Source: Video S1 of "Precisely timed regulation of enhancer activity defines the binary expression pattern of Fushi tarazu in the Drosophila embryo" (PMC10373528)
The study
The authors use live confocal imaging of Drosophila melanogaster embryos to follow levels of the transcription factor Ftz in single nuclei, and in other movies transcription from the gene and its separate enhancers, to ask how cells come to their Ftz level.

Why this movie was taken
It is the basic zoomed-in view of Ftz protein in an otherwise untreated embryo. The endogenous ftz gene carries a LlamaTag, which binds maternally supplied GFP; binding brightens the GFP and carries it into the nucleus. Green is therefore Ftz protein over a background of unbound GFP; magenta is the nuclear marker MCP-mCherry-NLS (blurred for display). There is one panel, a maximum intensity projection of a slightly flattened embryo. The printed clock runs from -27 to 8 min, where 0 is the onset of gastrulation; the frame interval is not stated. Scale bar 20 µm.

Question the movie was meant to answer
How is Ftz protein distributed among the nuclei, and does its level or distribution change over the time filmed?

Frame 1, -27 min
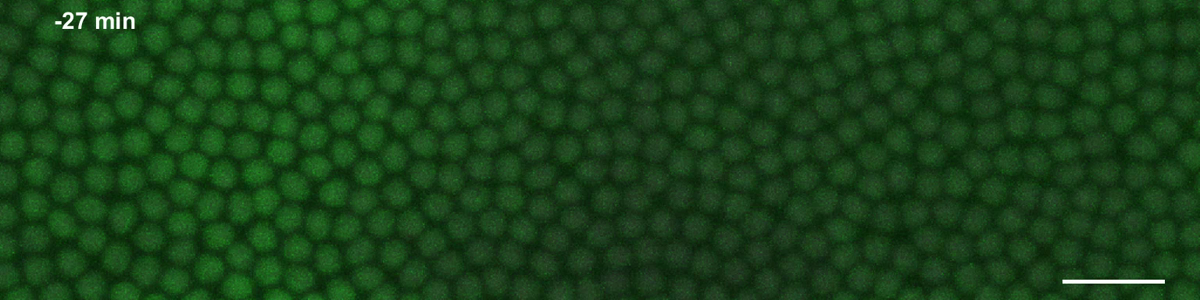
The Drosophila embryo here is a blastoderm: a single layer of nuclei under the surface, which at this age is normally in nuclear cycle 14, with membranes growing down between nuclei to make cells. Ftz is a pair-rule transcription factor. From other work, gap and pair-rule proteins acting on several ftz enhancers set up seven stripes along the head-tail axis, and Ftz also activates its own gene through an autoregulatory enhancer. The LlamaTag reports protein rather than transcription: newly made Ftz captures GFP already present and carries it into the nucleus, avoiding the delay of GFP maturation. The movie can therefore follow whether each nucleus gains, keeps or loses Ftz as gastrulation approaches.

At -27 min the nuclei are closely packed, rounded and in interphase, and Ftz is graded rather than clearly on or off. One broad domain, roughly six or seven nuclei wide, has the strongest nuclear signal and fades into its neighbours without a sharp border. Nuclei in mid-field are lowest. In the close-up, those at the far end are only modestly above the cytoplasm and fairly similar to one another. Because unbound GFP also enters nuclei, that faint signal may include little Ftz. Probably the early enhancers have begun to act, but narrow stripes have not resolved.

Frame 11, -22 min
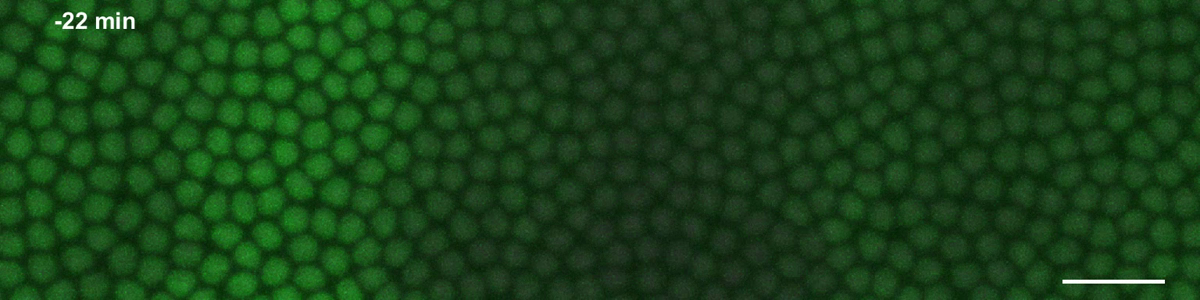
The nuclei are diverging: those in the broad domain and at the near end of the field gain Ftz, while those between domains gain none or lose some. In the close-up, the same nuclei brighten gradually over five minutes without dividing or exchanging places, so the domain strengthens because its nuclei accumulate Ftz, not because cells gather there. Neighbours rise unevenly, and a few inside the domain lag, so their Ftz output is not yet uniform.

Mid-field nuclei fade until the nuclear marker dominates, and a strip that gains almost nothing now separates the strong domain from the rising near-end nuclei. Beyond mid-field and at the far end, two weak bands are just emerging, mostly because nuclei between and beside them fade. Ftz RNA is known to be short-lived, with a half-life of about 7 min (PMC5633203), so repression by other pair-rule and gap proteins would probably let early, low-level Ftz decay between stripes. Less unbound GFP could also dim these nuclei, although they lose more than the cytoplasm does. Autoregulation may be contributing to the rise, but protein level alone cannot separate it from continuing input by the early enhancers.

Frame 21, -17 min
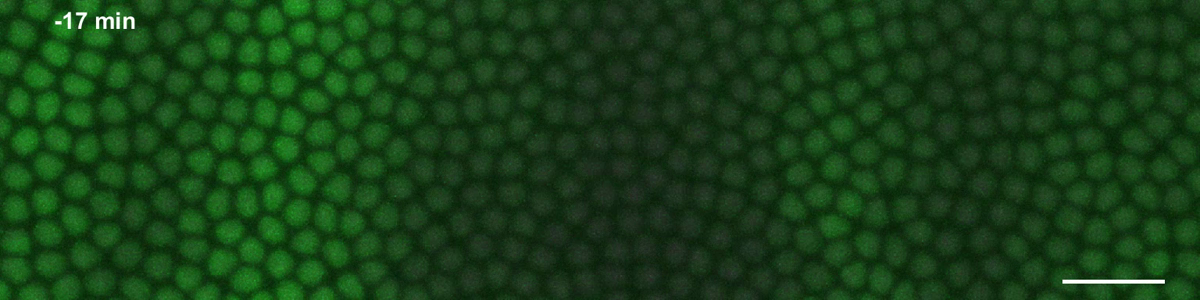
Neighbouring nuclei are now taking opposite paths, and this separates a second stripe at the near end of the field. In the close-up, the outer nuclei gain about a fifth more Ftz over five minutes, while those facing the strong domain start only slightly dimmer, stop gaining and begin to lose it. Because rising and falling nuclei lie only a few rows apart, bleaching or general GFP loss cannot explain the split. The loss is still gradual, so synthesis there is probably falling, as repressors such as Hairy begin to act, rather than already shut off.

The strong domain no longer gains at its peak, and nuclei on its mid-field flank, which had been gaining until a few minutes ago, now lose about a sixth of their Ftz, so it narrows. Beyond mid-field, a band a few nuclei wide strengthens unevenly, with a weaker one at the far end. The mid-field gap spans about two and a half stripe spacings, so one or two stripes have probably yet to appear; ftz stripes are known to arise at different times (PMC8527495).

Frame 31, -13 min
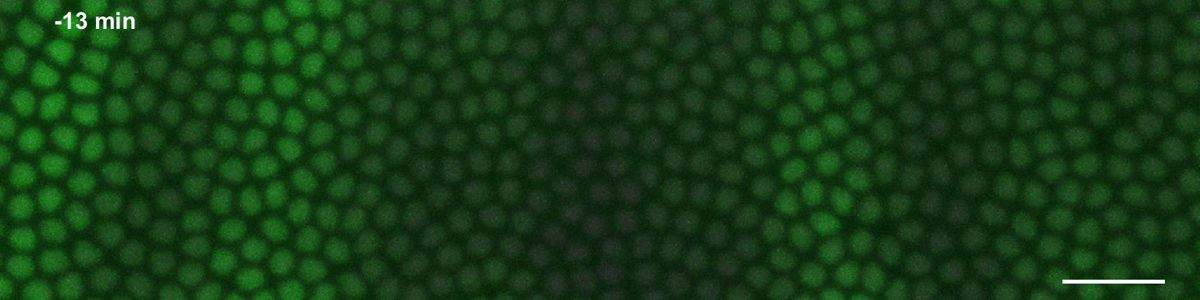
The broad domain is resolving into a narrower stripe because nuclei on both its flanks are losing Ftz, most on the mid-field side. In the close-up, individual nuclei there dim steadily over four minutes while keeping their places, and several began almost as bright as the central nuclei that now outshine them. A fairly high Ftz level therefore did not secure continued expression at this stage: either autoregulation is not yet strong enough, or repressors override it. Decay of existing protein with little new synthesis would give this loss.

Even the central nuclei dim slightly, so this stripe is past its earlier peak, while the near-end stripe keeps gaining and is now the brightest. Their opposite trends argue against general bleaching. Beyond mid-field, the band also gains Ftz and becomes more continuous as nuclei beside it fade, sharpening its contrast. The far-end band stays weak, and no clear stripe has yet formed in mid-field, so the stripes are maturing on different schedules.

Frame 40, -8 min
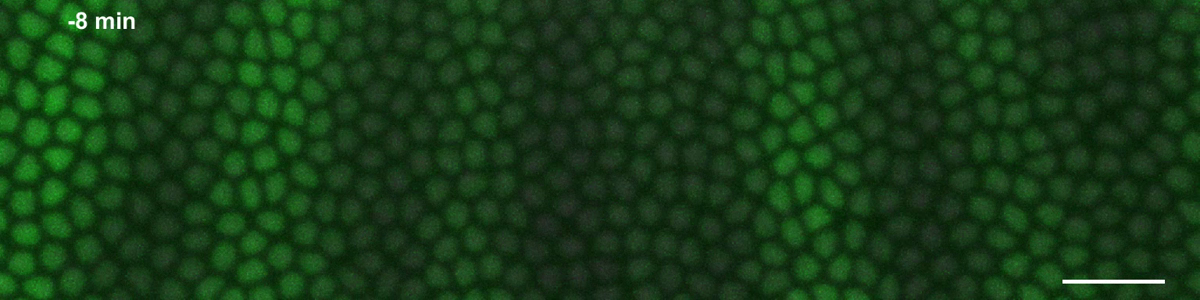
A new Ftz stripe is starting in mid-field, from nuclei whose weak early Ftz had been fading. In the close-up, nuclei farther from the strong domain begin only slightly above the lowest nuclei, then brighten unevenly from about -12 min while keeping their neighbours. Nuclei between them and that domain fade, and those on its edge lose Ftz too. High prior Ftz was therefore not needed for this late rise, so a stripe-specific or pair-rule-driven enhancer probably starts it. Autoregulation could amplify it later.

The two near-end stripes hold strong Ftz while nuclei between them dim further, so contrast grows mainly by loss from the gap; the strong domain's central nuclei still dim slightly, more slowly than before. The far-end band is splitting: nuclei in its middle lose about a quarter of their signal, while those on its inner side gain Ftz and those at the edge of the field hold theirs. In other work, stripes 6 and 7 begin as one combined band (PMC8527495), which would fit. Deeper in mid-field, faintly raised nuclei are also beginning to gain Ftz and could become another stripe.

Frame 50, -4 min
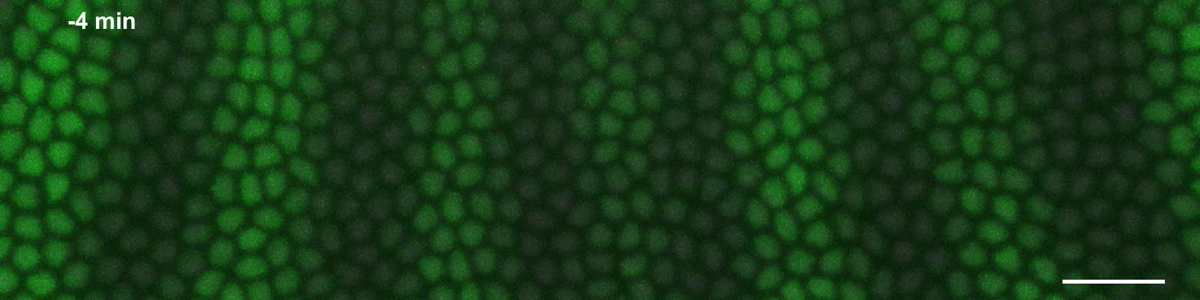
The embryo now has seven Ftz bands in view, probably the full set, the last of them entering at the far edge. The central one, fourth from either end, forms from the mid-field nuclei that had begun to rise. Its nuclei gain unevenly and modestly, while the neighbouring new stripe stands out more because its nuclei gain Ftz and those flanking it fade. In other work, ftz stripe 4 comes last, has no known enhancer of its own and falls to about a quarter of normal without the zebra element (PMC8527495); that would fit this lag.

At the far end, the close-up shows neighbouring nuclei diverging. Those at the edge brighten steadily over four minutes, while those a row or two inward lose their remaining Ftz. The field shifts slightly, but the same nuclei can be followed, so this is real accumulation. A nearly one-cell border results, probably because repressors silence one row while its neighbour keeps transcribing. The established stripes hold their level in central rows, where synthesis probably balances decay, but rows on their far side keep losing Ftz, so these stripes narrow and slide slightly over the nuclei toward the near end.

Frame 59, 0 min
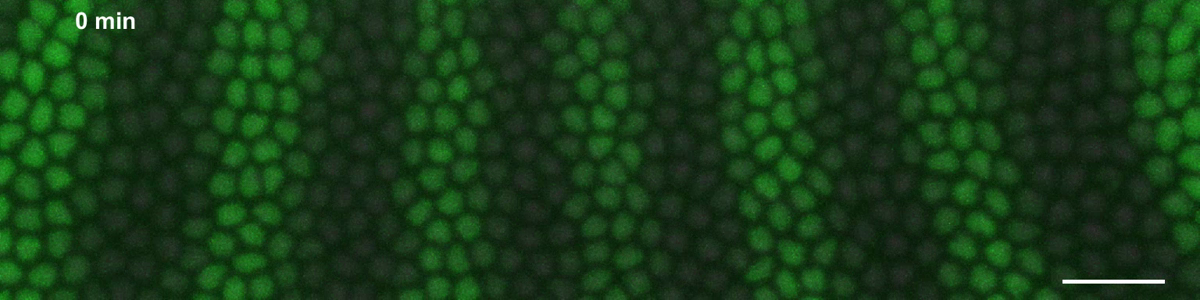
The late stripes are catching up, so at gastrulation onset Ftz forms seven clear bands about three nuclei wide. The central stripe goes from a faint patchy band to a continuous one, and the late stripes on either side of the older ones gain nearly as much. The older strong stripes change little in their central rows, probably near a balance of synthesis and decay, but their far-side rows keep dimming. Protein levels cannot show which enhancer is driving them; in other work, deleting the autoregulatory element impairs ftz only after gastrulation (PMC12752513), so other enhancers may still do most of it.

In the close-up, the far-end stripe strengthens because its own nuclei gain Ftz, about as much as the central stripe's; the sheet moves inward by only about a third of a nuclear spacing, bringing few new nuclei into view. Just outside, a few nuclei keep weak, intermediate Ftz, so the border is less strictly one cell sharp than I suggested. Interstripe nuclei continue to dim toward background, consistent with continued repression. Nuclei at both ends, most at the far end, have drifted slowly toward mid-field since well before this, so the shift probably belongs to known nuclear movements before gastrulation (PMC1794437).

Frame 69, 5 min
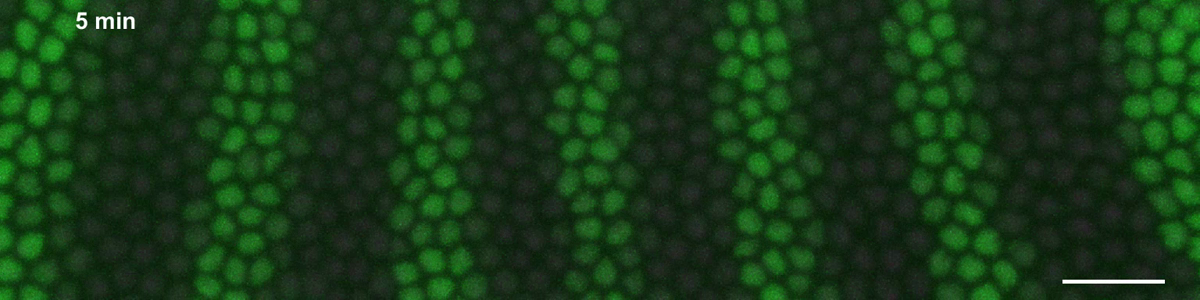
The seven-stripe pattern is being maintained, evened out and trimmed on one side. The central stripe still gains Ftz, so the last to appear now approaches the others, and the late stripe next to the far-end one gains too. The older strong stripes hold in their central rows, but their rows facing the far end lose Ftz over five minutes, by a fifth or more, while the marker in those nuclei does not change. With a short-lived protein, the steady central level requires continued synthesis, and the far-side loss means it is failing there.

At the far-end stripe's near-side border, the close-up shows weakly expressing nuclei taking different paths: one gradually gains Ftz and joins the stripe, another, close by, stays weak, and a third begins to rise from near background at about 3 min. Edge cells can therefore still rise or stay low, perhaps because they receive different amounts of activator and repressor. Nuclei farther out stay at background, so repression holds there.

Neighbours keep their places, with no clear cell intercalation yet. Mid-field nuclei shift about 4 µm sideways, across the head-tail axis, while those at both ends move less, so the sheet is deforming rather than only drifting as a whole.

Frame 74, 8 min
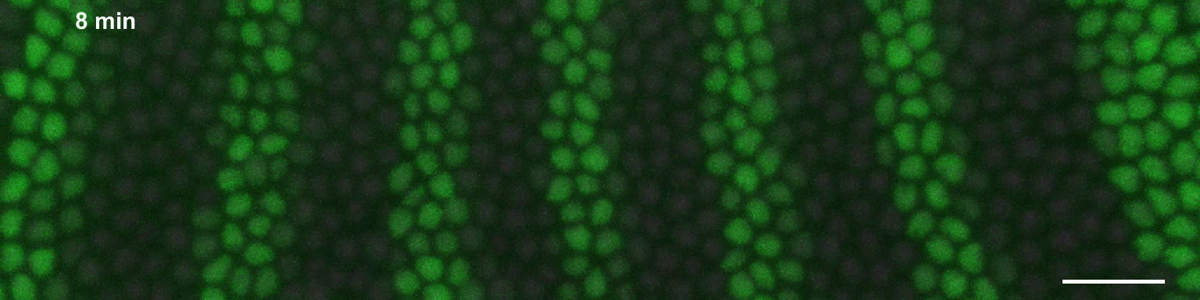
The embryo is holding its seven-stripe pattern while the tissue carrying it deforms faster. The central stripe now matches or slightly exceeds its older neighbours, and the interstripe nuclei stay at background. With so short-lived a protein, this persistence implies continued ftz expression within stripes and repression between them.

Borders are still changing. In the close-up, of two weakly expressing nuclei on the near side of the far-end stripe, one keeps gaining Ftz and the other rises only a little. Meanwhile rows on the far side of most other stripes lose more Ftz, while their near-side rows mostly hold, so the stripes are now two or three nuclei wide with stronger near-end sides. In other work, ftz stripes narrow from the posterior at gastrulation, in response to Sloppy-paired (PMC5035143), and pair-rule stripes shift anteriorly (PMC5633203); both would fit if the near end is anterior, though the movie does not state the embryo's orientation.

Nuclei at both ends move toward mid-field, about 2 µm at the near end and 4-5 µm at the far end in three minutes, faster than before. Cells are probably being displaced by gastrulation, but neighbours in the close-up stay together, without clear intercalation.

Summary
The Drosophila blastoderm turns graded Ftz expression into seven stripes by setting each nucleus's balance of synthesis and decay. From other work, gap and pair-rule proteins act on separate enhancers, Ftz activates its own gene, and ftz RNA has a half-life of about 7 min (PMC5633203), so repressed nuclei can clear Ftz within minutes. At -27 min, one broad domain had the most Ftz, with lower, graded levels elsewhere. By -17 min, a near-end stripe had separated and another band was strengthening beyond mid-field. From -13 to -8 min, nuclei on both flanks of the strong domain lost Ftz, a mid-field stripe rose from nuclei with weak, fading Ftz, and the far-end band split in two. Seven bands were visible by -4 min and continuous by 0 min. The central stripe, last to appear, matched its older neighbours by 8 min. Most stripes lost Ftz on their far side and so slid over the nuclei toward the near end, by about one to three rows in the earlier ones. Nuclei kept their neighbours, so the pattern arose by gain and loss within nuclei, not cell sorting. Persistence to 8 min implies continued synthesis.

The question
Ftz distribution changes from broad and graded (-27 min) to seven stripes, about three nuclei wide at 0 min and two or three at 8 min, separated by nuclei near background. Stripe nuclei gain or keep Ftz, while interstripe nuclei lose it, as -17 and -8 min show. Levels remain uneven within stripes: far-side rows are still losing Ftz, and some border nuclei are intermediate at 8 min. The movie answers clearly for pattern and direction of change, but only partly for level: signal is uncalibrated, from one projected embryo, and unbound GFP adds background that itself seems to fall. It cannot show which enhancer is active or whether autoregulation maintains Ftz; in other work, the autoregulatory element is needed only after gastrulation (PMC12752513).

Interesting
1. Nuclei on the strong domain's mid-field flank first gained Ftz until about -21 min, then lost nearly all of it by gastrulation, halving roughly every 5-6 min. Early Ftz may not commit a cell, because repression can override autoregulation or autoregulation is not yet effective. I am confident of the loss, not the cause. Pulsing Ftz at different times while imaging the autoregulatory enhancer would test this.

2. Stripes began at different times, yet the central one had caught up by 8 min. Shared regulation may equalise stripes started by different enhancers. The order is clear; the equalising mechanism is a guess. Tracking Ftz per nucleus in several embryos, with the zebra or autoregulatory enhancer disrupted, would test it.

3. Stripe borders were not fixed after 0 min: far-side rows lost Ftz, while on the far-end stripe's near side one nucleus joined, another began rising later and a third stayed weak. The stripes may be tracking moving regulators, with chance bursts deciding single cells. I am sure of the far-side loss, less of the few border nuclei. Imaging Ftz with Even-skipped, Runt or Sloppy-paired, beyond 8 min, would show whether regulators predict outcome.

